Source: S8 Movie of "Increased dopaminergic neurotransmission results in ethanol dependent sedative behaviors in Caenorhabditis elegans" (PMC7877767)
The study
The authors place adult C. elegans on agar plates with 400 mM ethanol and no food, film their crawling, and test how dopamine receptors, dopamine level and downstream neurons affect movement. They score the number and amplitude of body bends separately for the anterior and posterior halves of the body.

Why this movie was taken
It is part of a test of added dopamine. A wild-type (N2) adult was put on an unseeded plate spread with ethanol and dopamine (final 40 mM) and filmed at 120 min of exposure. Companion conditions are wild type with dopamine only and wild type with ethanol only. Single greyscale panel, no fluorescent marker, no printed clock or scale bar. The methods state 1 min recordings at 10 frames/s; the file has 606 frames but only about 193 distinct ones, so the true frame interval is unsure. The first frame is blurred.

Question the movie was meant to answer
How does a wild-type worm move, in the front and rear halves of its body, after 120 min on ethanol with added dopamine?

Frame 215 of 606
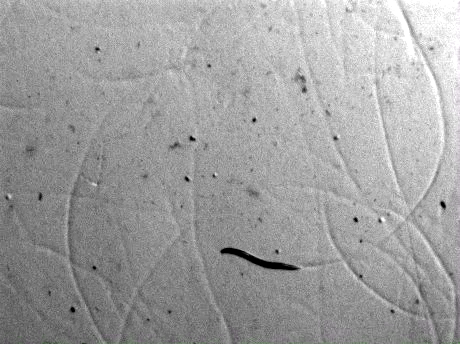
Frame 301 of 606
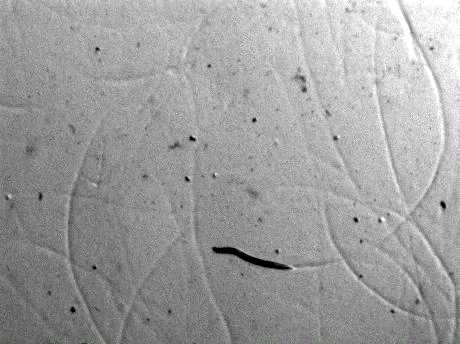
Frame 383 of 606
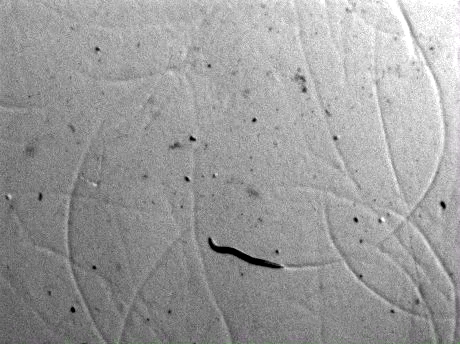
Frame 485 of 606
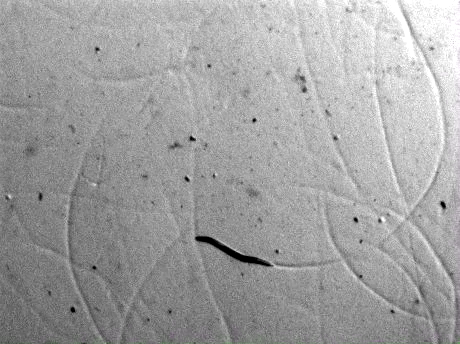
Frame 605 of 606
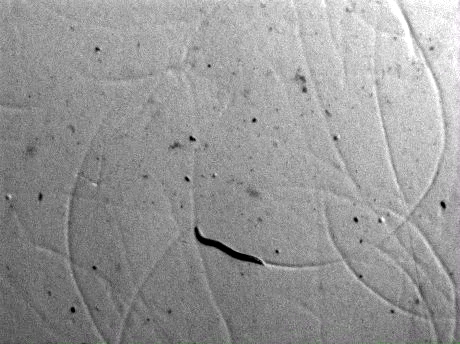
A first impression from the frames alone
Only one of the two half-waves drives the worm: one thrust pulse per cycle. The tail is drawn forward while the hook-side bend travels from neck to midbody (for example 311 to 328 and 523 to 539). It almost stops while the opposite bend forms and passes. Symmetric undulation pushes on both half-cycles and moves the body almost continuously. Here the opposite half-wave seems too shallow to grip, so distance per cycle may understate what each effective bend achieves. This is a mechanical consequence that a count of body bends would miss.

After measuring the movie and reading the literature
Sedated worm lurches forward once per bending cycle
In this film of one worm on alcohol plus dopamine, the neck bends at a normal rhythm but the body moves forward in a single lurch per cycle (6 of 8 cycles clearly) and nearly stops in between, while its two opposite bends run down the body as a close pair instead of being evenly spaced; why the single lurch arises is not settled.

A crawling nematode passes bends alternately to either side, and normally both push. The first reader saw this sedated worm advance once per cycle and proposed that one of the two bends is too shallow to grip.

The movement is real, in one worm. Midlines in every distinct frame show six clear pulses of midbody and tail in six successive cycles from frame 170; the two earlier cycles pulse weakly. The period is 67 frames, and speed falls almost to zero between pulses. Two-per-cycle power is at most 7% of one-per-cycle power, although the head angle carries a strong second harmonic. The centroid pulses too, so the tail is not simply reeled in. Drift and repeated frames do not explain it.

The two control movies, wild type on ethanol and wild type on dopamine, never near a stop: their slowest speed is 71-89% of the mean. Clean twin peaks were not demonstrated there. None of the three other sedated movies opened shows the regular rhythm, so this is not a general sign of sedation.

Two details change the reading. The opposite bend forms at the neck in the pause but travels during the thrust, just tailward of the hook. And the two bends are bunched: the hook follows within 25 frames in 8 of 8 cycles at midbody, against 0 of 9 in wild type on ethanol and 0 of 3 on dopamine. The opposite bend is shallow at the front but equal at midbody.

What makes the single lurch is unsettled. A drag model given the measured shapes reproduces the speed (r=0.87). In it the hook supplies most thrust, as the first reader supposed; but the hook alone gives a less clean pulse than the real shape, and delaying the opposite bend half a cycle abolishes the one-pulse rhythm without abolishing the stops. Degrading a normal worm's shape showed that neither bunching alone nor one side at 30% depth gives the film's stop-start movement; removing one side completely comes close. I favour the two defects acting together in a flattened body, at about 45%, with shallowness alone at about 35%.

The paper reports this condition as fewer, flatter bends, scored by front and rear; side and timing are not analysed in what I read. The nearest opened work links one-sided motor drive to circling and slowing. This is a new instance of a known kind. Whether ethanol with dopamine causes it needs more animals with dorsal and ventral sides identified.

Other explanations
1. Opposite half-wave too shallow to grip (first reader), about 35%. For: 3-4 times shallower at 25% of body length; model hook alone yields 64-89% of mean speed, opposite alone 16-19%, baseline-dependent; in normal shapes, removing one side entirely gives one pulse (P1/P2 9.7 and 4.3) with 46-47% slow time, close to the film. Against: with one side at 30% depth, nearer the front ratio here, P1/P2 is only 1.1-3.9 and slow time 2-8%; depths are equal at midbody; doubling or tripling the opposite bend without retiming leaves one pulse dominant; it moves during thrust.
2. Tonic one-sided contraction or an individual/turning quirk rather than the treatment: cause untested, 1 worm. It would not change the movement description.
3. Head hooking reels the tail in, under 10%. For: head moves back as tail moves forward at hook onset. Against: the centroid pulses equally.
4. Repeated frames, drift or tracking artefact, under 2%.

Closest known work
Nearest opened: PMC6173582 (passages opened): driving the AS motor neurons biases bending to one side, with circling and lower speed; inhibiting them blocks the body wave. Same: one-sided bending with slow, circling movement and disturbed propagation. Different: optogenetic; no per-cycle speed pulse or bend pairing in the passages read.
PMC8560089 (passages opened): within-cycle asymmetry of head bending (slow bending, fast straightening); not between sides, and no propulsion pulse in the passages read.
PMC7877767 (source): same film; flattening and fewer bends.
Openings only, not read: PMC4148232 and PMC8626090 (dopamine-DVA-NLP-12 and bend depth), PMC4277086 (bend propagation), PMC7809443 (burst-and-coast fish, analogy).
Left as new: in one worm, a normal-rate neck rhythm with paired opposite bends and one forward pulse per cycle.

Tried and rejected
Rejected: drift, repeats and tracking error; body shortening as sole source of tail pulses.
Withdrawn after checks: my earlier claim that timing outweighs shallowness; neither alone reproduces the stops.
Measurements against or weak: the model predicts less complete pauses than measured (lowest speeds about 0.24 of mean, measured about 0); the first 2 of 8 cycles pulse weakly; wave-speed estimate (0.125 in thrust, 0.049 BL/10 frames in pause) is noisy because there is little curvature in pauses; 0 of 4 other sedated worms repeat the rhythm; two clear peaks per cycle were NOT shown in the controls (P1/P2 0.95 in wild type+ethanol, 9-38 in short dopamine segments with slow trends), only that they do not stop. So the first reader's refutation test is met for 'companions show a near-stop' (they do not) but not decided for 'companions show two peaks'.
The late part of the lower NLP-12 worm was excluded because it leaves the view.

